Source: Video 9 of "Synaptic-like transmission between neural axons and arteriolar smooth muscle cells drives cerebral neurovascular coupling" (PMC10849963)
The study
The authors ask whether glutamate-releasing axons signal directly to arteriolar smooth muscle cells (aSMCs) in the cerebral cortex, and what the NMDA receptor subunit GluN1 (gene Grin1) in these cells does in normal blood flow control and in stroke.

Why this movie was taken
It is part of the stroke experiments. Brain vessels of living, anaesthetised adult mice are filmed by two-photon microscopy in the acute phase of middle cerebral artery occlusion. Left: control (SMACreER:Ai96). Right: cKO (SMACreER:Ai96:Grin1 fl/fl), in which tamoxifen removes GluN1 from aSMCs. Red: rhodamine in the blood, showing the vessel lumen. Green: GCaMP6s made in aSMCs, brighter when cytosolic calcium rises. The plot below draws aSMC GCaMP6 signal (ΔF/F0, %) against time in seconds during ischemic stroke; blue is control, orange is cKO. The printed clock runs from 00:00 to 08:04 (min:s, judging by the plot axis). Scale bars 30 µm. Frame interval and imaging depth are not given for this movie.

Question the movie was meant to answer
During ischemia, what happens to aSMC calcium and to the vessels, and does it depend on GluN1 in aSMCs?

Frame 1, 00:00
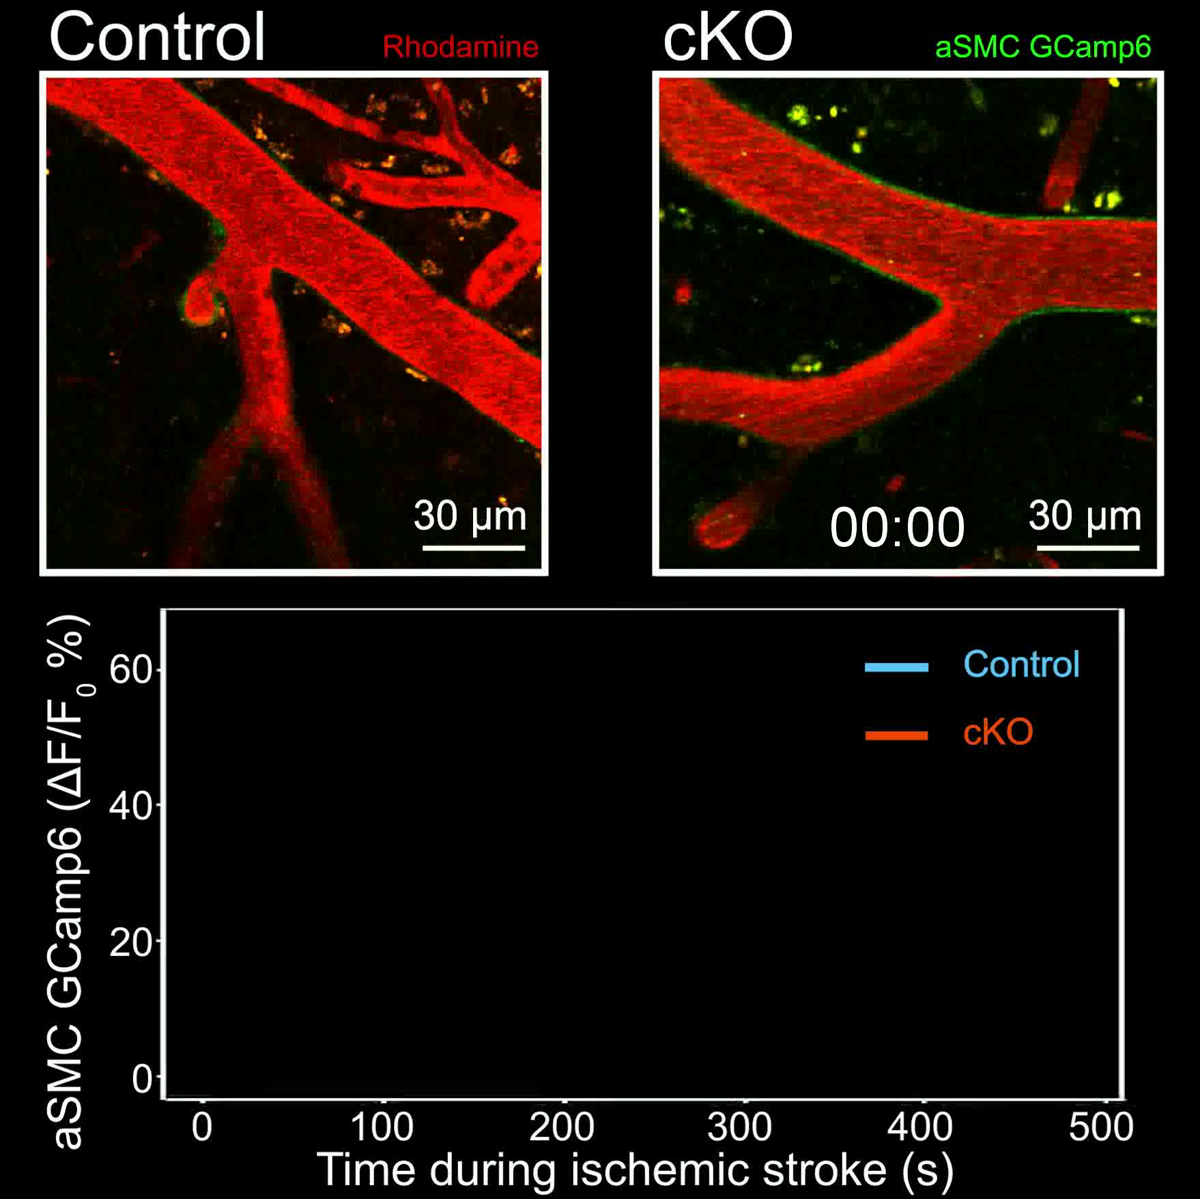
In each mouse, a cortical arteriole with a lumen about 23-26 µm wide gives off a narrower branch, and a thin coat of smooth muscle wraps the endothelium. Cytosolic calcium sets the tone of this muscle: calcium activates myosin through calmodulin and myosin light chain kinase, the cells shorten, and the lumen narrows; when calcium falls, the vessel relaxes and flow rises. GluN1 is the obligatory subunit of NMDA receptors, which pass calcium, so removing it from aSMCs tests whether glutamate acts on the muscle directly. Ischemia is a harsh test because, in other work, energy failure and spreading depolarization flood the tissue with glutamate and potassium.

At the start, both arterioles are open and the muscle is quiet. Rhodamine plasma fills both lumens, and the fine streaks within them probably come from blood cells moving during the scan, so some flow likely persists. GCaMP6s forms only a faint, thin rim along the walls, consistent with low calcium, and neither wall is pinched. The bright specks in the tissue are probably autofluorescent and not aSMC calcium. Some smaller control vessels lack a clear rim and show dark blood cells, so they may be venules or capillaries. The trace is still empty; the two branches differ in size (about 14 µm in control, 18 µm in cKO), so each vessel is best compared with itself.

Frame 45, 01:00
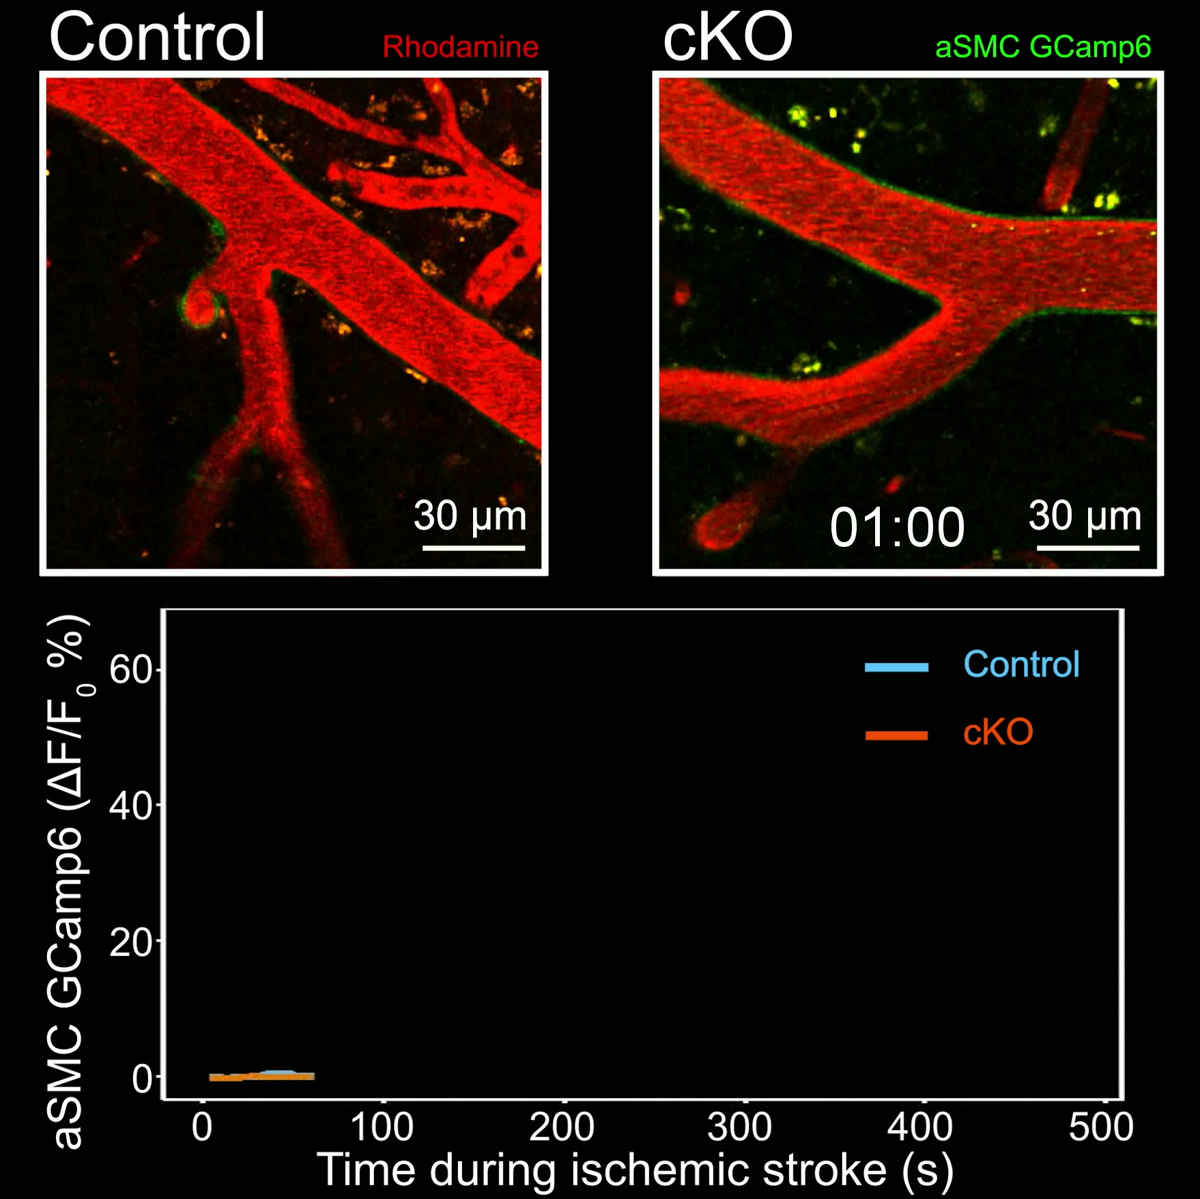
The smooth muscle stays quiet through the first minute in both mice. Both GCaMP6s traces lie on zero, and the control's rise of less than 1% is too small to count as a calcium event. Neither trunk nor branch changes width visibly, as expected if calcium-driven tone is steady.

So reduced supply alone has not yet triggered contraction here. In other work, ischemic neurons hold their ion gradients for a minute or more before a depolarization wave releases potassium and glutamate; this cortex is probably still before that point, although the clock may not start at occlusion. If so, GluN1 would have had little glutamate to sense, and the matching traces do not yet test its role. Because ΔF/F0 sets each vessel to its own baseline, they also cannot show whether resting calcium is equal.

Shifting streaks in both lumens suggest that blood cells still move, but their speed cannot be read here.

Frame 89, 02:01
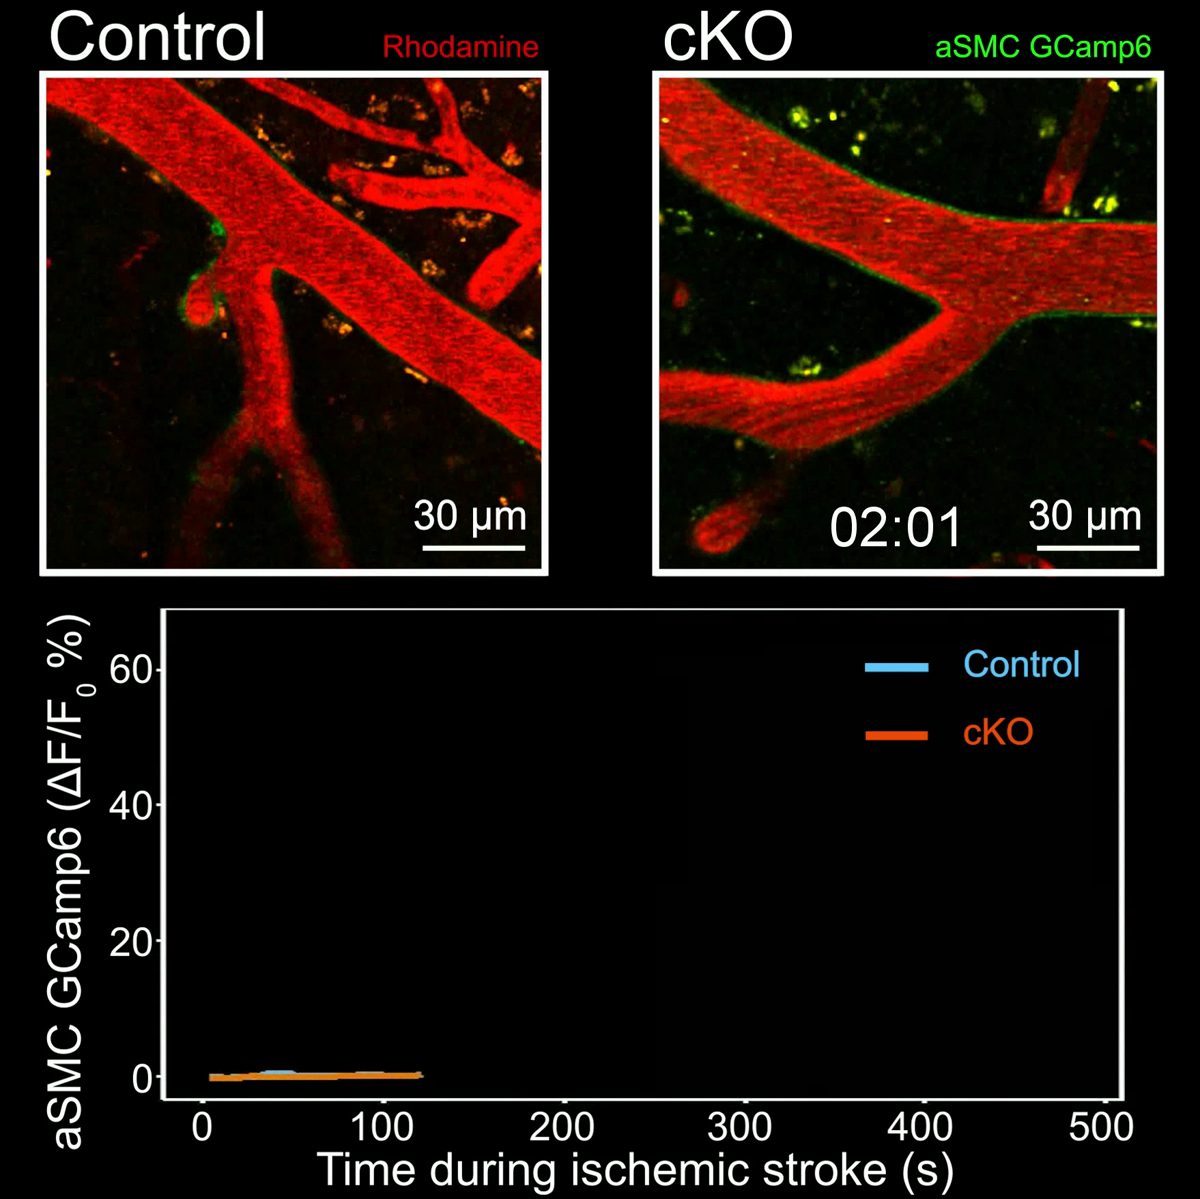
The smooth muscle as a whole remains quiet through the second minute in both mice: GCaMP6s stays on zero in control and cKO, and neither trunk nor branch narrows or widens measurably. The control's earlier sub-1% rise did not grow, which supports reading it as noise. Calcium entry and removal in the muscle therefore still appear balanced, and tone holds steady with or without GluN1.

One control muscle cell beside the branch point is an exception: it brightens on and off and flares near 01:55. Its neighbours stay dark and the wall beside it does not move, so this is probably a local calcium event that does not spread, and it is too small to lift the average.

This argues against a gradual calcium climb driven by reduced supply alone. If a vessel-wide response comes, it more likely needs a distinct trigger, such as a depolarization wave, but neuronal activity is not imaged here. Blood cells probably still move, since the streaks in both lumens keep changing, although their speed cannot be read.

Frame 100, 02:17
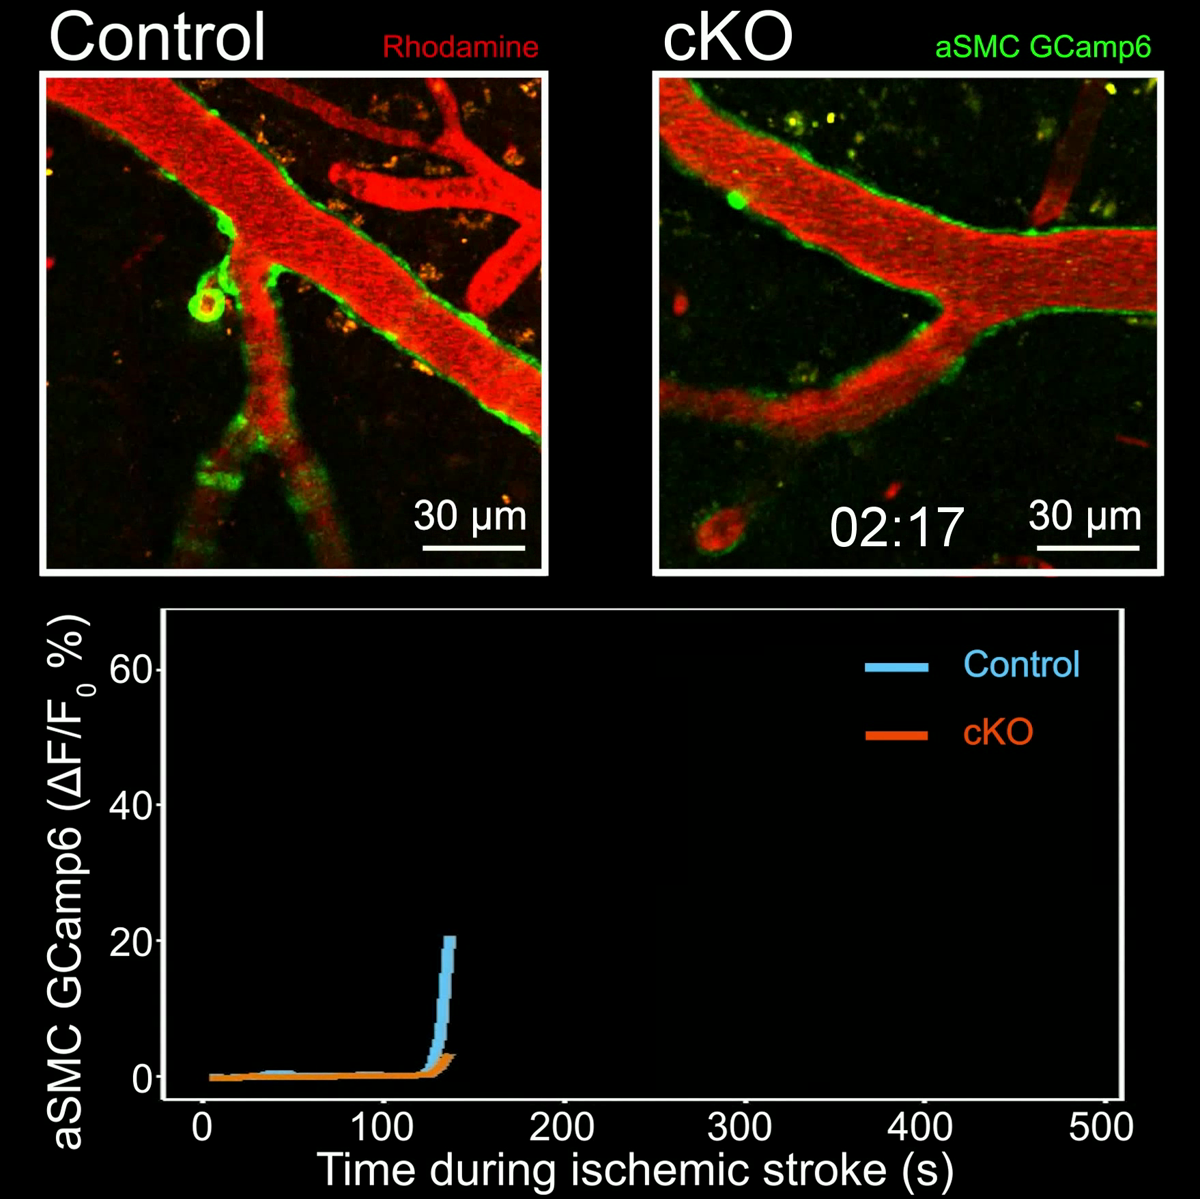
The smooth muscle abruptly leaves its steady state in both mice and begins to contract. Calcium starts climbing near 125-130 s; by the end of the interval GCaMP6s is up about 20% in control but only about 3% in cKO. Control cells light up along the trunk, in bands around the daughter branches and in a tight ring around a small side vessel, whose lumen has shrunk. In cKO, one trunk cell brightens first, near 02:10, then more of the wall, and the walls become scalloped.

Despite the smaller signal, muscle without GluN1 has so far narrowed its trunk about as much as control: roughly 13-25% in cKO against 10-30% in control. The cKO branch narrows from about 18 to 14 µm and its far end fades first, although a focus shift may exaggerate that. ΔF/F0 therefore does not map simply onto contraction between the two vessels.

The sudden onset after two quiet minutes supports a distinct trigger, probably a depolarization wave. In a companion stroke movie of this study (Supplementary Video 8), neuronal spreading depolarization and arteriolar narrowing start within seconds of each other in both genotypes. Potassium could open voltage-gated calcium channels in the muscle without GluN1, explaining the cKO response, while NMDA receptors could add the larger control rise. The neighbouring control vessels stay GCaMP6s-dark, supporting their identity as venules or capillaries.

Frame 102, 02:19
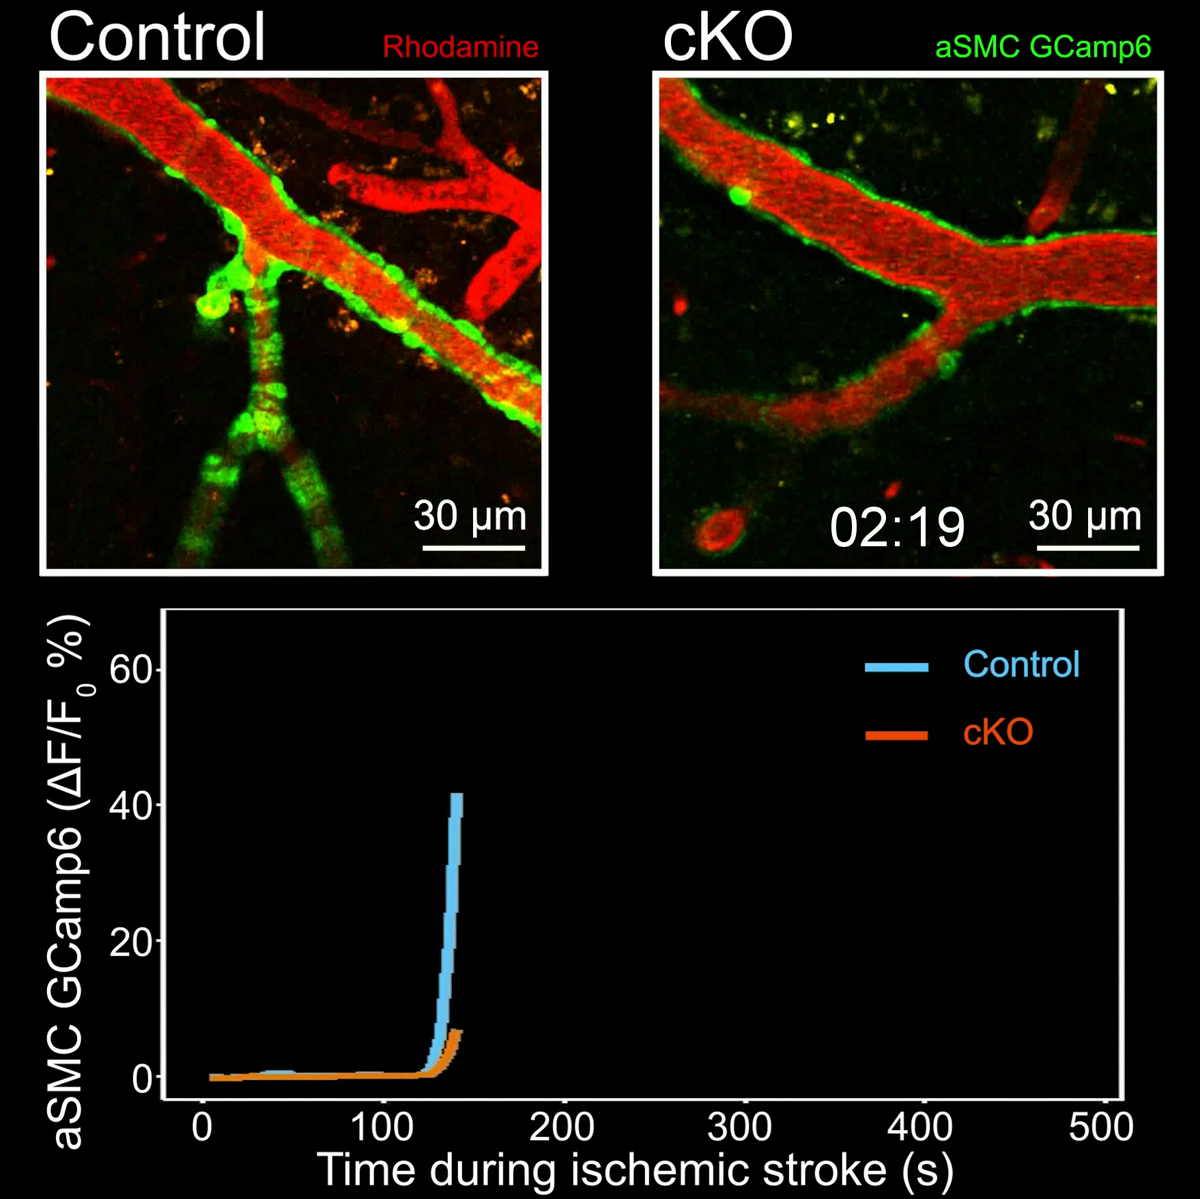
The control smooth muscle now contracts hard, and the narrowing spreads along the trunk. The stretch running past the neighbouring vessels leads and is down to about 40% of its starting width, the stretch next to the branch point to about half, and the trunk across the branch point still keeps about three-quarters. Narrowing to half width covers the roughly 60 µm up to the branch point in about 2 s. It shows as sharp steps at particular places on the wall, one of which stays put while another appears nearer the branch point, so the muscle seems to shorten segment by segment. GCaMP6s doubles to about 42%, active cells bulge into beads and bands, the stem branch narrows, and the side vessel's lumen is no longer visible. Neighbouring vessels keep their width, so a focus shift alone is unlikely.

About 30-40 µm/s lies at the slow end of the 2-9 mm/min (33-150 µm/s) reported for spreading depolarization (PMC5602748), which fits that trigger, although calcium passing from cell to cell could also contribute.

In cKO, GCaMP6s reaches only about 7%, yet the trunk has lost a quarter to a third of its width and the branch about 40%. The branch's far end dims, and one cell beside the junction brightens. Muscle without GluN1 thus contracts substantially, but the trunk less than in control. Bunching of contracted cells may inflate the control signal, and the trigger may differ in strength between mice.

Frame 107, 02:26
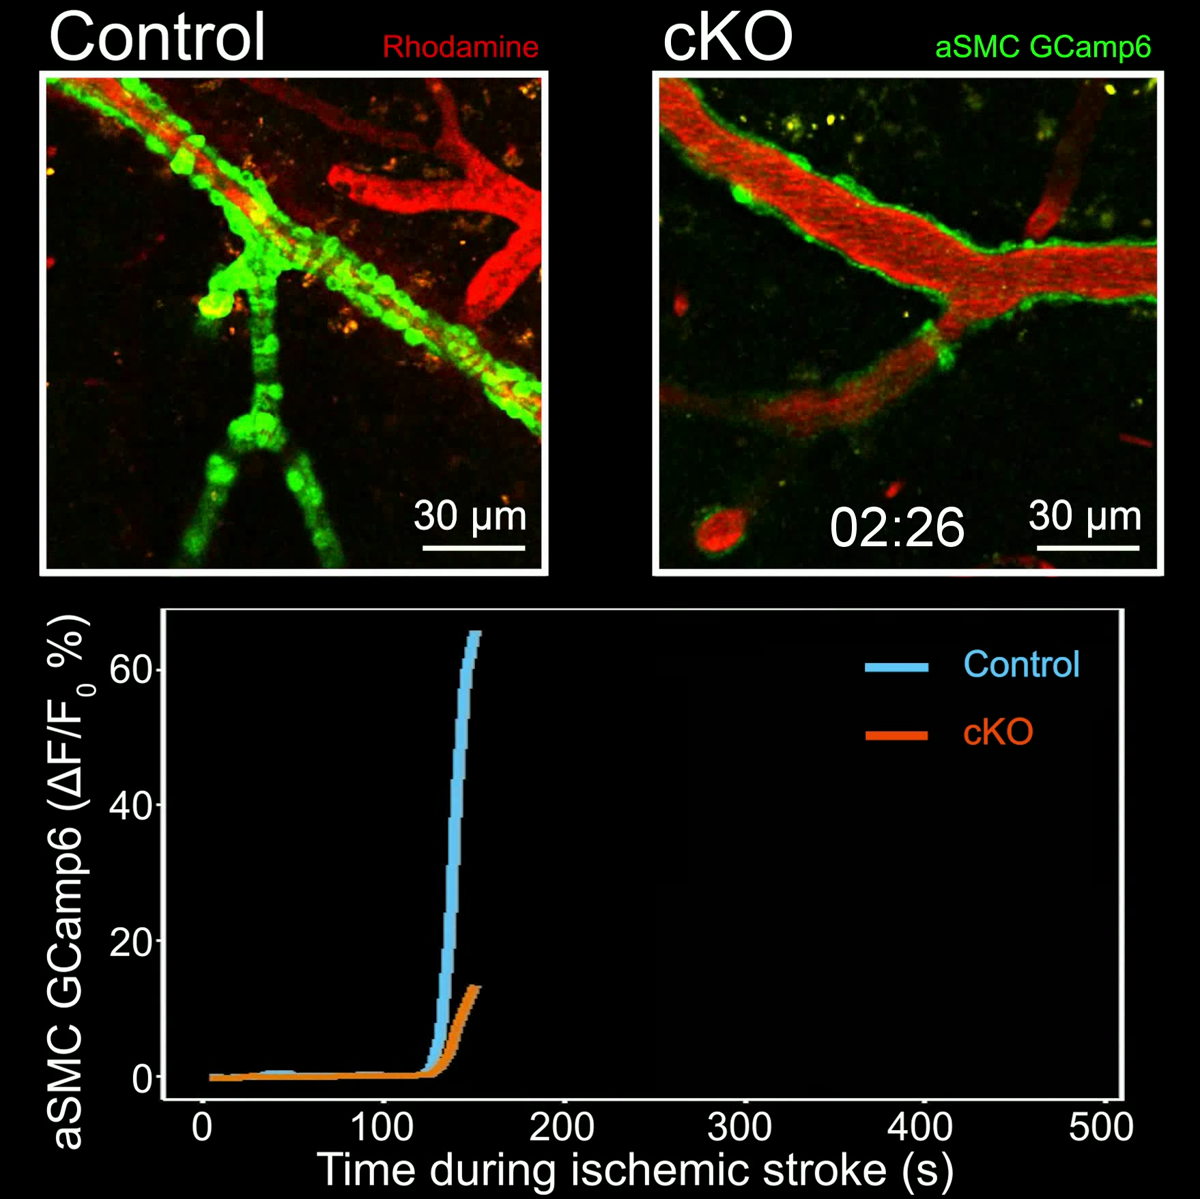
The control smooth muscle now drives its trunk close to collapse, while muscle without GluN1 contracts strongly but leaves the cKO lumen about half open. In control, deep narrowing crosses the branch point and reaches the opposite end by about 02:25-02:26, leaving about 5 µm there and a thin thread elsewhere. The side that led stays closed down, and the stem branch shows no plasma. Neighbouring vessels keep their rhodamine and width, so lost dye or focus cannot explain this. Flow resistance must be rising steeply.

Beyond the branch point the half-width narrowing needs about 6 s for 60 µm, roughly 10 µm/s. GCaMP6s also brightens later there, so calcium itself arrives late and not only the force. Modest narrowing precedes the bright bands on that side; weak early calcium or a falling pressure could explain it, and the deep closure follows as the cells light up.

Control GCaMP6s reaches about 65% but climbs more slowly; cKO reaches 13% and still rises. The cKO trunk has narrowed from 25-26 to about 14 µm, a loss of about 45%, its branch mouth is pinched, and plasma streaks persist. This fits NMDA receptors amplifying a sizeable GluN1-independent contraction, though trigger strength could still differ.

